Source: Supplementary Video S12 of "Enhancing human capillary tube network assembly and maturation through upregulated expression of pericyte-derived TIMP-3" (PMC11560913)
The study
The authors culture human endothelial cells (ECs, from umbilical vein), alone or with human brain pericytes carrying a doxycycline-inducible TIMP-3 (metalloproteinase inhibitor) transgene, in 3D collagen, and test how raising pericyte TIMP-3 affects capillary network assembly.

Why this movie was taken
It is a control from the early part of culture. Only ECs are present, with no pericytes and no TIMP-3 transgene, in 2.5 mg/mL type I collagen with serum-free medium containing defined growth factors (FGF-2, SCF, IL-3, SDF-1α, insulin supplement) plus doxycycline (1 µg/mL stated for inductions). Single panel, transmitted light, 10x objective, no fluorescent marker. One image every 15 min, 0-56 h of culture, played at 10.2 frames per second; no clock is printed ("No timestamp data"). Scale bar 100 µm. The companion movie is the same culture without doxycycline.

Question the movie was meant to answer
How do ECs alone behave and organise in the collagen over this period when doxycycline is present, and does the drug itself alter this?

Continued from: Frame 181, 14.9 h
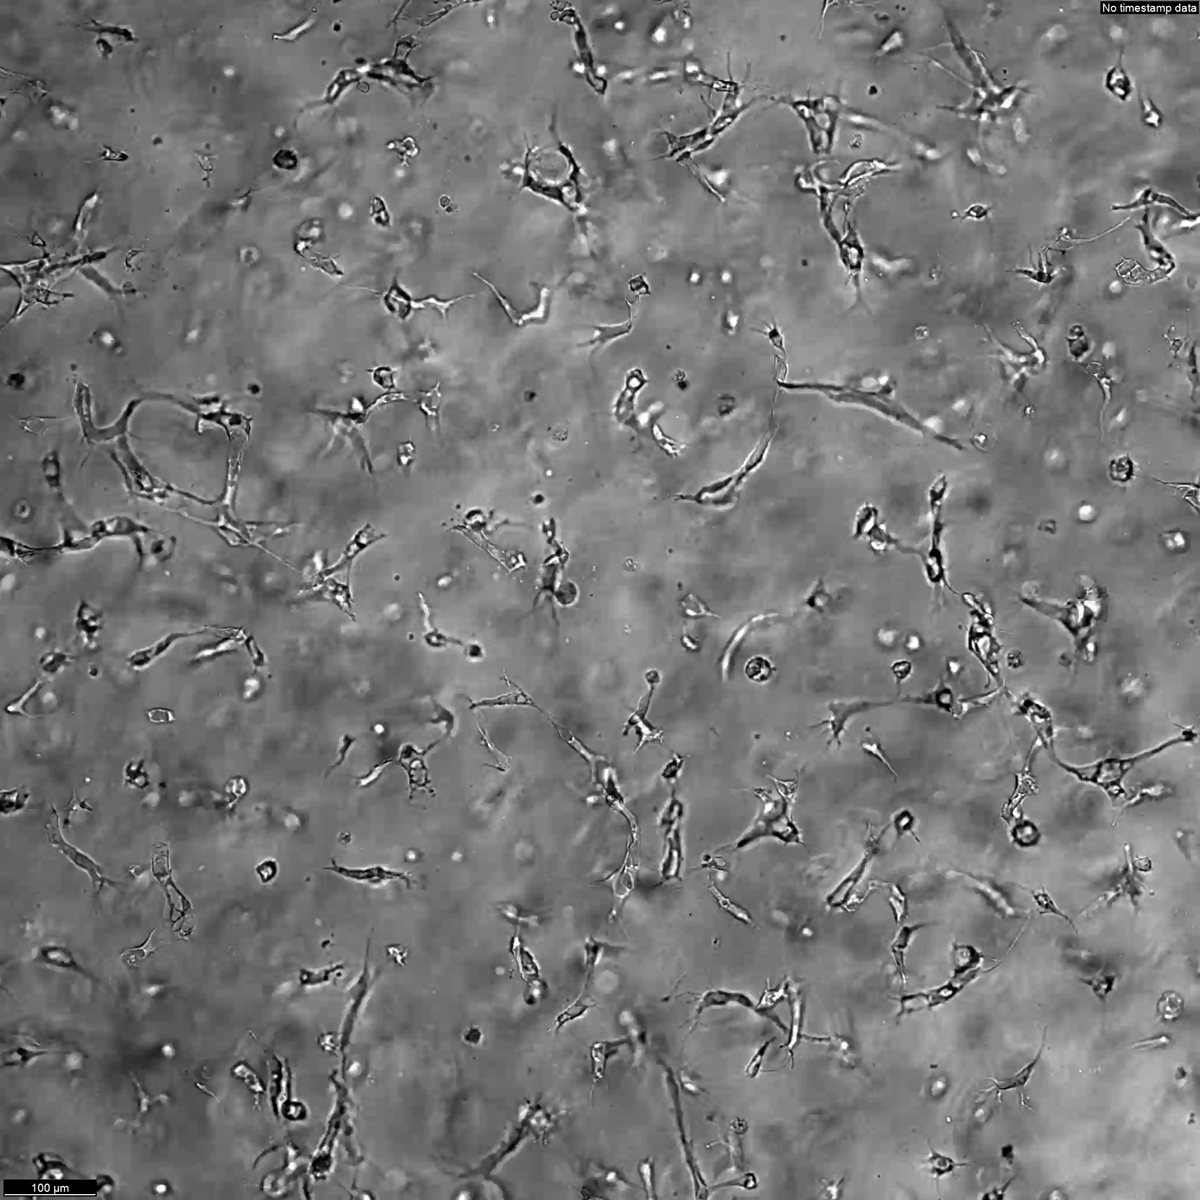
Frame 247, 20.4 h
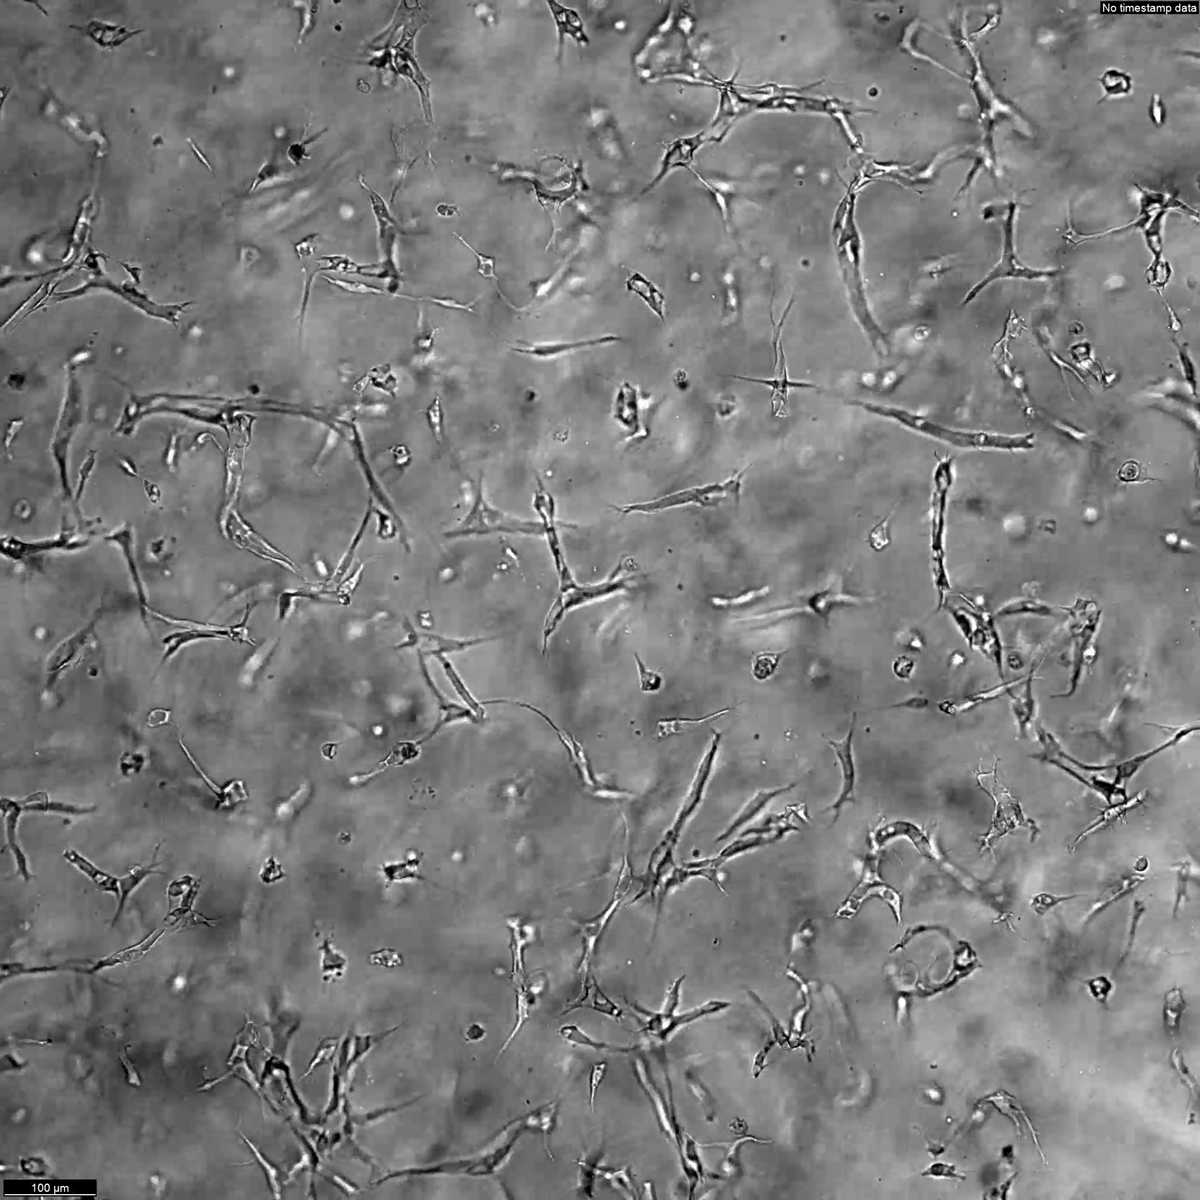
The ECs are consolidating: fewer, longer and smoother cords now carry more of the assembly, while contacts that do not hold are still dropped. On the left, the mesh itself was rebuilt. Its left and lower walls came away while the upper cord extended to a neighbouring group, so a new loop formed beside it by about 18.6 h, sharing the old right-hand stem. Near the top right, separate branches have joined into a chain several hundred micrometres long.

Below the centre, two groups fused at their bases by about 17.6 h and then elongated outward, but their bridge to another cell formed around 18.6 h and was gone by 20.4 h. The long chain beside them also apparently parted. Tension probably straightens well-anchored cords and breaks weak junctions. Recruitment continues: a large round cell on the right spread only after 18.6 h.

Toward the lower right, an arched cord thickened, and a nearby loop now holds smooth, rounded clear spaces. These are candidate lumens or large vacuoles, still unproven. Doxycycline has not blocked this progress.

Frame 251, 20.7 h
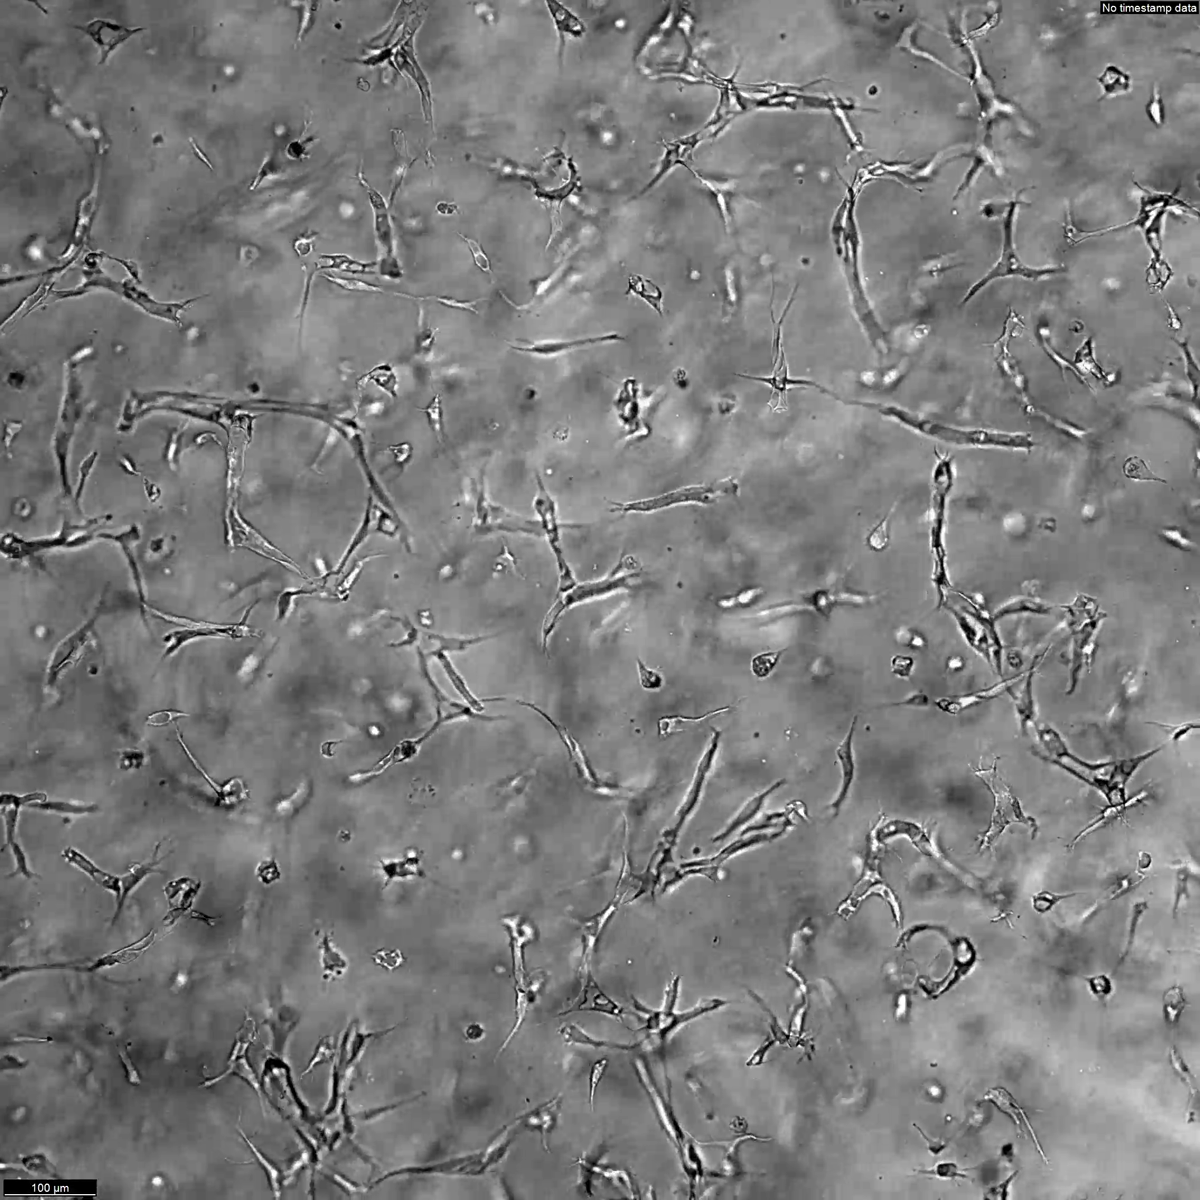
The ECs keep their main cords while individual cells and cord tips go on probing, so established contacts appear more stable than free edges. The mesh on the left and the long chain near the top right hold. Right of centre, a cross-shaped cell has lengthened one process toward the tip of the neighbouring spindle-shaped cord. The two now appear to meet, though overlap in depth is possible. On the right, a round cell has drawn out into a teardrop with a longer tail, and an oval cell in the upper left has narrowed into a spindle. Near the right edge, the thin link below a hanging cell group has apparently been lost.

In the loop toward the lower right, the arrangement holds: one wide clear space crossed by a fine line, with a small separate ring against its thin left wall. The spaces have not merged, so nothing here shows vacuoles fusing into a lumen, as happens in ECs elsewhere; cells curled around gel would look the same. Actin-driven extension with actomyosin retraction probably explains the rapid shape changes. Doxycycline has not stopped this motility.

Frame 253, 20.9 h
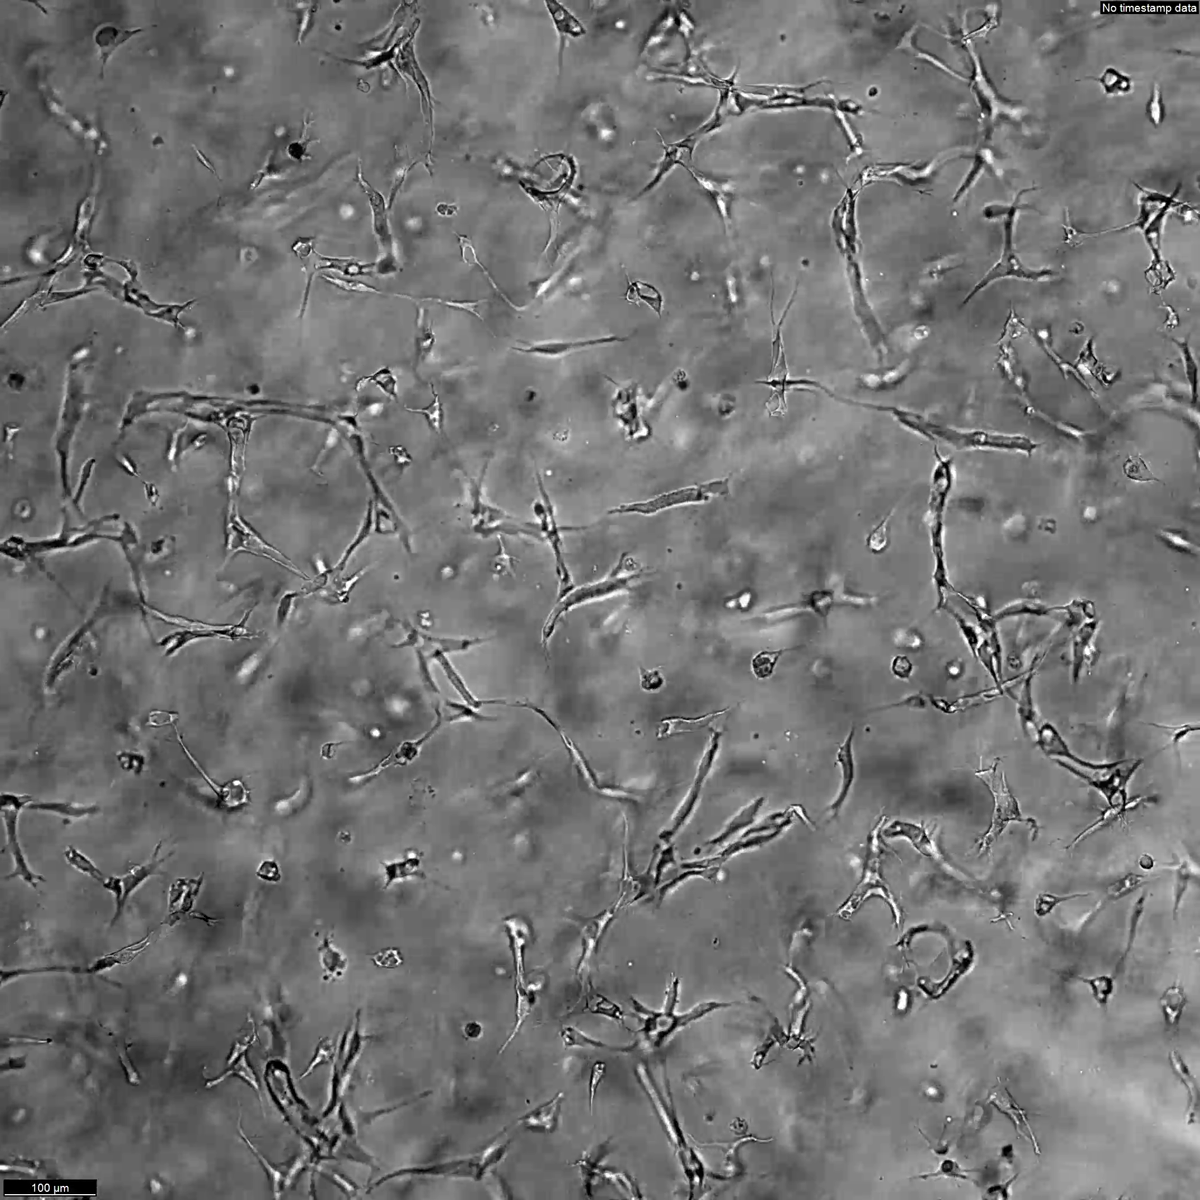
The ECs keep their multicellular cords almost unchanged over this single 15-minute step, while isolated cells and free edges are reshaped. The mesh on the left and the long chains on the right hold. By contrast, a teardrop cell near the centre has pulled in its tail and rounded up, and a spread cell at the upper left has drawn in its body while keeping a thin process. Others have pushed out new spikes. Such speed fits actin and myosin acting on existing membrane and adhesions, with junctions and matrix anchorage probably steadying the cords.

The cross-shaped cell shortened its rear process but kept the one reaching the neighbouring spindle, as expected if the forward attachment is stronger.

In the loop toward the lower right, the thin left wall now looks ragged and incomplete. This weakens the idea of a sealed, vacuole-fed lumen and favours a curled cell or cord around gel, although a slight focus shift could hide a thin membrane.

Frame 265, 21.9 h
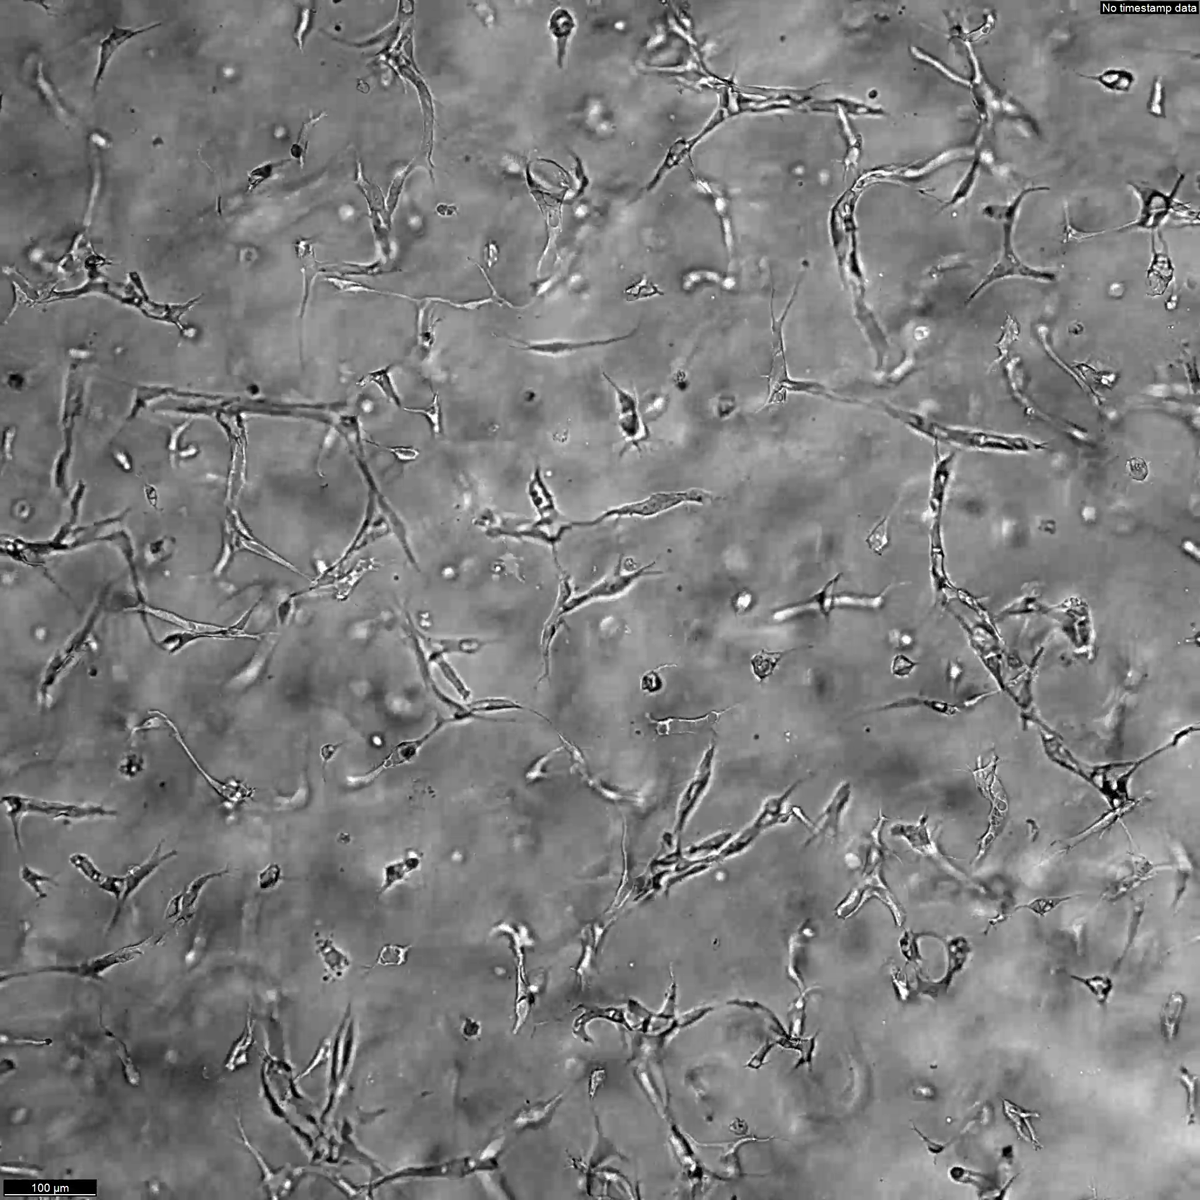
The ECs are converting touching neighbours into longer continuous cords, again dropping some links as others form. On the right, the cells below the long spindle pack into a straighter, thicker strand, and the lower branch point becomes linked to a cell near the right edge. Pale ovals within the strand could be vacuoles, early lumens or gaps between cells lying side by side.

Right of centre, the cross-shaped cell and its spindle neighbour now look continuous, strengthening the earlier reading of a real contact. Below the centre, a branched cell joins the group to its right through an arched process, while its link to the cord above apparently parts. A free, crescent-shaped cell moves up to the tip of the nearby fan-shaped group. Junction formation combined with actomyosin tension probably drives this rearrangement.

In the lower right loop, cell bodies now flank a smaller space, as if the cells are closing around it, although a sealed lumen remains unproven. Doxycycline still permits joining.

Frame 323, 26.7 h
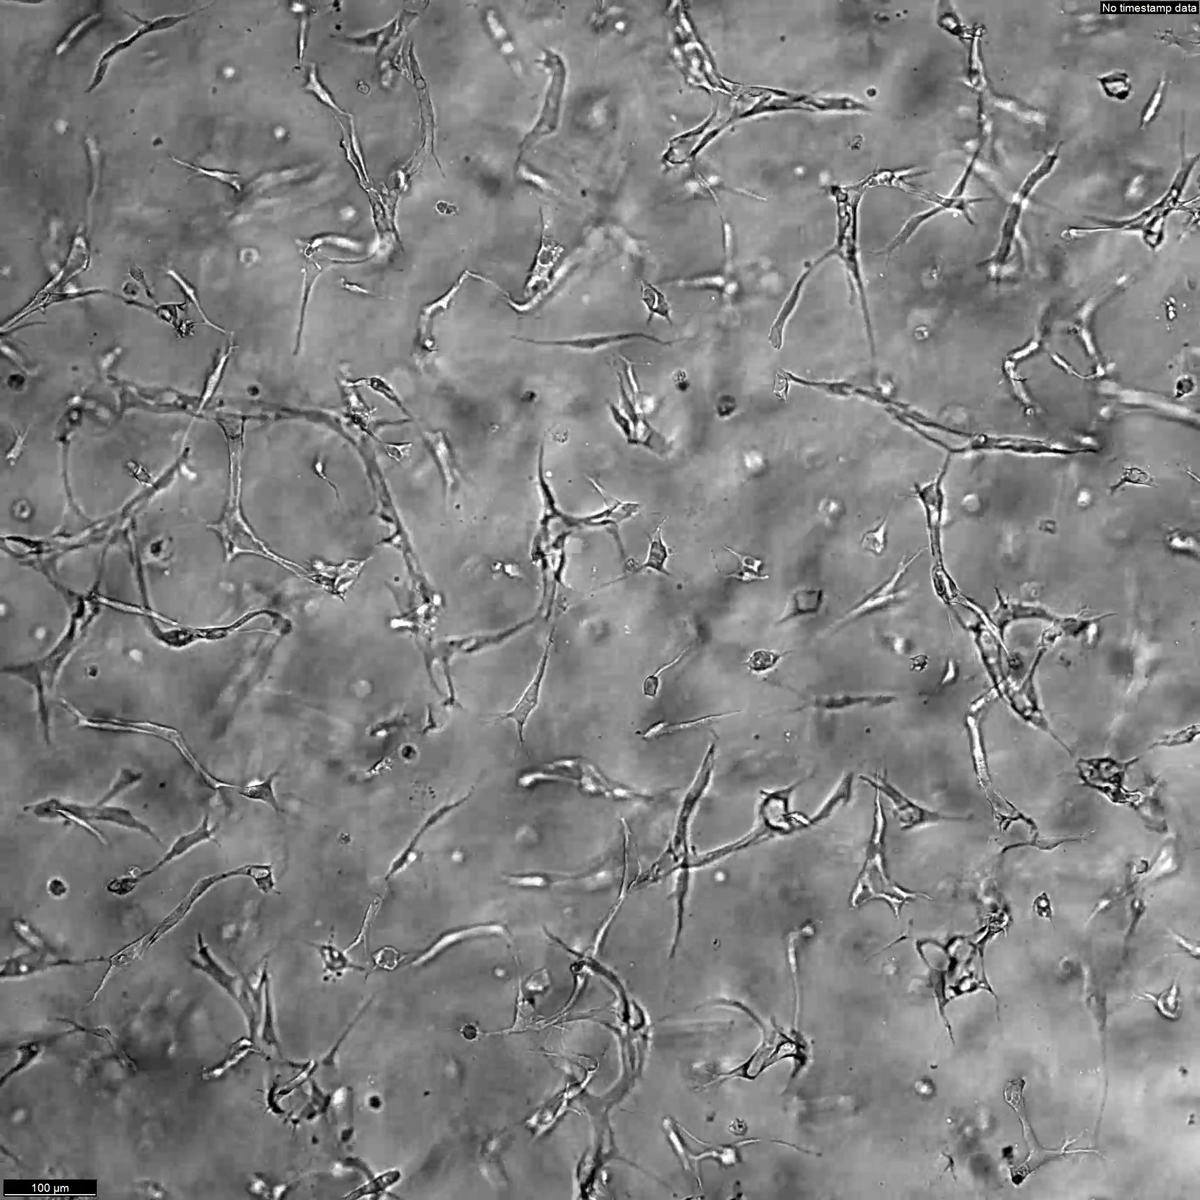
The ECs are trading connections as they widen the network, so linkage grows while individual junctions are still lost. The main strand on the right gained a side branch: a free, elongated cell below it reached up and touched the strand by about 25 h, and it has held since. The strand's lower end then thinned, and the old branch-point cluster pulled away and compacted by 26.7 h. On the left, the mesh's right wall lengthened and swung off its floor, opening the loop, but it now appears to reach the central chain. The long chain near the top right has parted.

Probably, actomyosin tension redistributes along the better-anchored cords and pulls weaker junctions apart, while integrin-anchored tips find new partners. The fan-shaped group took in its neighbouring crescent cell, with a rounded clear space beside the join, a possible vacuole or an enclosed gap.

In the lower right, the single space has become several pale compartments among crowded cells, further weakening the stable-lumen reading. Cord assembly continues in doxycycline.

